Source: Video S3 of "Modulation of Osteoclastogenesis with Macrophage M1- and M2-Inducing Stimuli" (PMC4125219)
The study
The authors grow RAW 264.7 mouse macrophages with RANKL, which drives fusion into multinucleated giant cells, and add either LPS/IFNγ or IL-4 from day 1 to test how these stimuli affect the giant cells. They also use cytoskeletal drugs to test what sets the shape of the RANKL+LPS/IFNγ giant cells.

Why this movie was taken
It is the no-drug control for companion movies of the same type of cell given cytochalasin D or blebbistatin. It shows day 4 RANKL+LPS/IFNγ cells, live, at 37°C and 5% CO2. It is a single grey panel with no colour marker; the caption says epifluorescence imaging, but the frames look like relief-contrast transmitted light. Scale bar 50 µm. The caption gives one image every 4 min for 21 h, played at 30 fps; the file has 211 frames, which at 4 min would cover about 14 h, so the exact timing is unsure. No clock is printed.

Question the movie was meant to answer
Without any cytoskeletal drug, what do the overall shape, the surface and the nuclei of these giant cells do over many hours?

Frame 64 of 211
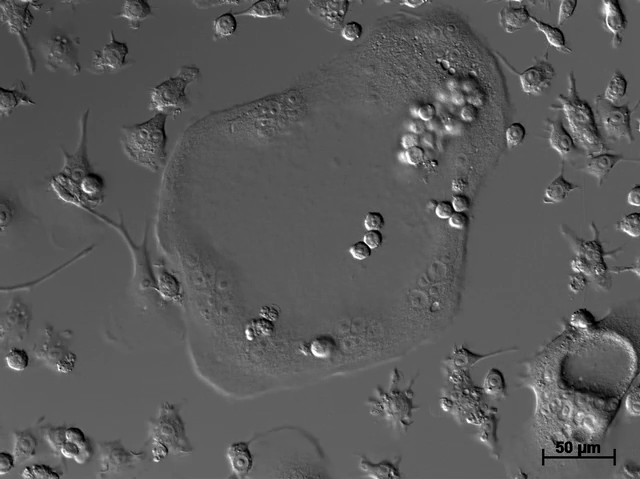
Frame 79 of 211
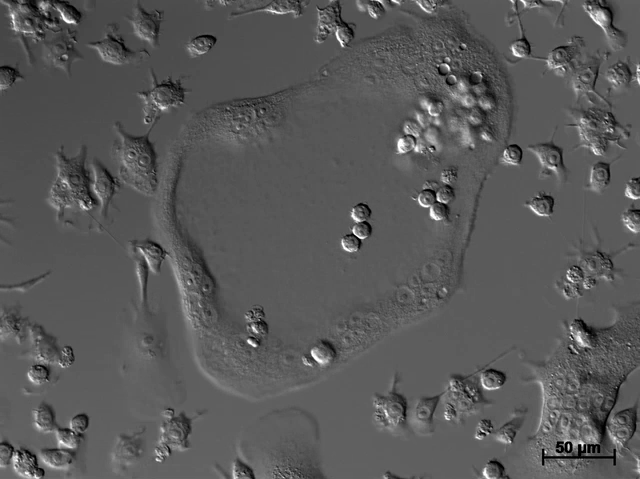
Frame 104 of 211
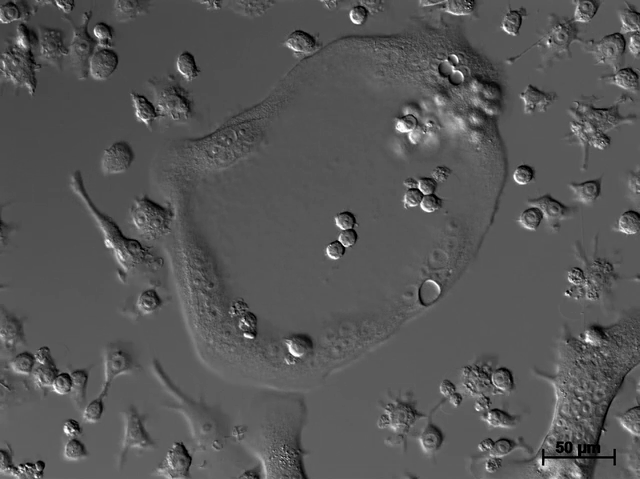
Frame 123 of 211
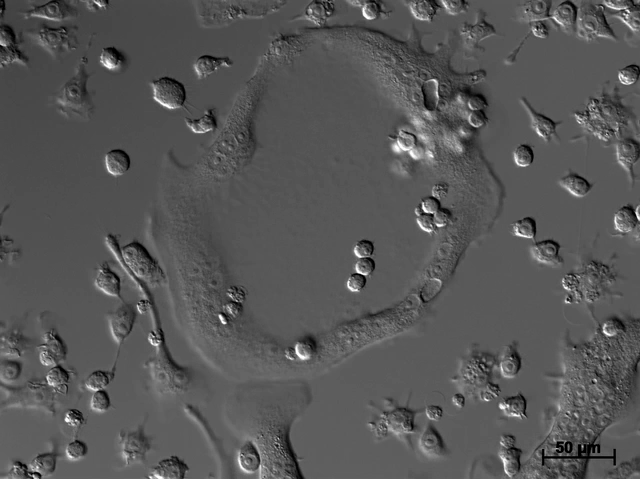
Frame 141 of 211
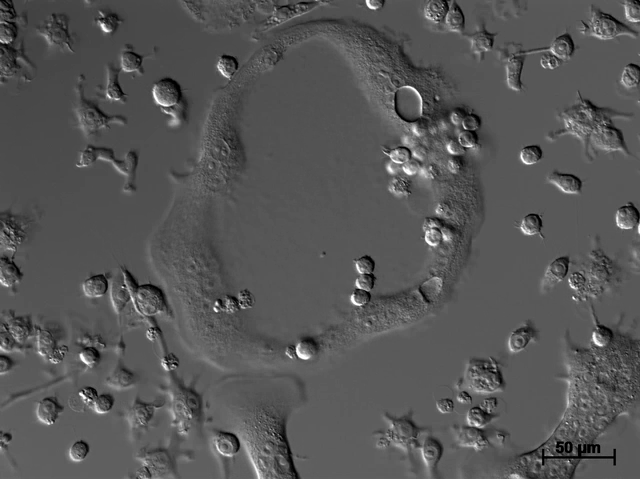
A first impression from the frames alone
Round passengers tend to move toward whichever flank is compacting into a ridge. The notes treat the passenger reversals as unexplained. In three episodes the direction matches band compaction. In frames 64-79 the flank opposite the cable side compacts and the trio and quartet move about 8-13 µm that way. By about frame 113 the lower cable-side band narrows, and over 104-123 the trio moves about 25 µm toward it. In frames 201-211 the opposite flank narrows again, and the trio and bright body move about 20-25 µm toward it. Inference: a migrating zone of high cortical tension both gathers cytoplasm into a ridge and draws in the surface, which would make a flow oscillator in one syncytium. The counter-evidence is that the trio keeps moving away from the cable side in frames 79-104 while that ridge flattens, and the central speck barely moves late on. Three episodes could be coincidence.

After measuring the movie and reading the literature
Riders do not follow the thickening flank
Small round cells that appear to sit on one macrophage giant cell drift back and forth, but their direction matched the flank narrowing into a ridge in only 11 of 28 time windows, no better than chance, and what moves them is not settled.

The giant cell in this control movie has a thin centre, a thicker border with nuclei, and small round cells that appear to ride on it. The first reader proposed that riders move towards whichever flank compacts into a ridge, and inferred a roving zone of cortical tension.

The displacements are seen. Tracking gives 10-13 µm leftward for trio and quartet in frames 64-79, 25 µm for the trio in 104-123, and 21-24 µm for trio and bright body in 201-211. Stage drift alone cannot explain them, because objects elsewhere move the opposite way.

The rule fails in this one cell. Riders moved towards the more-narrowing flank in 11 of 28 ten-frame windows, and 0 of 15 narrowing-velocity correlations were significant. None of the three cited episodes matches on every usable line. In 64-79 the left band narrows on one line of two. The right band narrows mainly in 90-104, while riders still go left, and not clearly in 104-123. In 201-211 the two left lines disagree. In 40-64 the left band narrows by 16 px on one line while trio and quartet move right. The pipeline is not blind: it finds trio-quartet coupling, r about 0.7.

What moves the riders is not settled. Carriage by the sheet was my preferred reading, but the test it needs did not support it: with riders masked, sheet texture near the trio is uncorrelated with the trio (vx r=-0.04, p=0.90; vy r=0.31, p=0.26). Unmasked agreement was probably the trio's own image. The texture is weak, so carriage is not excluded. Nor is the nearest edge a general guide: 3 of 12 edge-rider correlations reach p<=0.05, and left-edge windows agree in 25 of 63. Local carriage and independent crawling both remain open; tension and actin flow are untested.

No untreated repeat exists. In blebbistatin 3 of 6 tracked objects still reached or neared the border, one by about 137 µm; in cytochalasin D the quartet moved little after the first hours. Widths were not measured there.

The paper passages and Figs 1, 2, 6, 7 and 8 are static on this point and show no riders' motion. The nearest opened work is bead transport by actin flow in 3T3 cells. Nothing secure is left as new: the proposed coupling is not there, and the drift of the riders is an unexplained observation in one cell.

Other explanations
1. Roving high-tension zone that gathers a ridge and draws in the surface (first reader). For: 64-79 fits on one of two left lines. Against: 11/28 windows, 0/15 correlations, wrong sign on the right, counter-episodes 40-64 and 90-104. In blebbistatin, 3 of 6 objects still reached or neared the border: pair x=255 to 398 px, single body about 198 px (about 137 µm) over about 4.6 h; drug activity was not verified. Tension itself is not measurable here. About 5%.

2. Riders crawl by themselves. For: no masked-texture agreement, trio and quartet part in 201-211, and the trio lengthens late. Against: the trio keeps its grouping and is coupled to the quartet. About 30%.

3. Last episode only: pull or crowding linked to the neighbouring giant cell and the new lower-right lamella (frames 193-211). One event, cannot be tested; about 30% for that event and overlapping with the others.

4. Stage drift. Against: opposite simultaneous motion (104-123, x: trio +19, cluster -15, left debris -15 px). Not sufficient; under 5%.

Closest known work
Nearest opened: PMC5299216 (passages): beads bound to 3T3 lamellipodia move rearward at the speed of actin flow; cytochalasin D slows this strongly, 50 µM blebbistatin only slightly. Same: surface loads transported by a cell. Differs: micron beads at the edge, one direction, about 46 nm/s, actin imaged. Left as new: nothing secure; only slow reversing drift of whole small cells on one giant cell, cause unknown.
PMC4125219 (source, opened): thick border and thin centre, drug effects; no rider analysis in passages read.
PMC3349023 (opened, passages): live osteoclasts fuse and split into compartments; no surface flow in passages read.
Abstract only: PMC5550915, retrograde actin flow at RAW264.7 fusion zones; PMC12849310, cortex flows while surface particles stay still in detached Dictyostelium, a warning that riders need not report cortical flow; PMC6080608, tension gradients deform cells.

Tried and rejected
- Sheet-texture velocimetry, unmasked: seemed to reverse with the trio at a third of its speed; not upheld when riders were masked, so withdrawn as support.
- Masked version: median 4 near tiles per frame, 22 frames with none; far tiles absent in 66 frames. Low power.
- Outer edge as general predictor: 3 of 12 correlations, left-edge windows 25/63; rejected as a rule.
- Inner-edge velocity as predictor: no significant zero-lag relation in 9 tests.
- Best-lag values over +/-20 frames, e.g. r=-0.87: few smooth samples and many lags, not used.
- Stage drift from background tiles: motile cells, no absolute value.
- Central speck: steady only from about frame 151, then about 50 px down; surface unknown.
- Right-band widths late in the film: contaminated, discarded.
- S2 pair2 and singleL tracks run along the frame border and are poor.

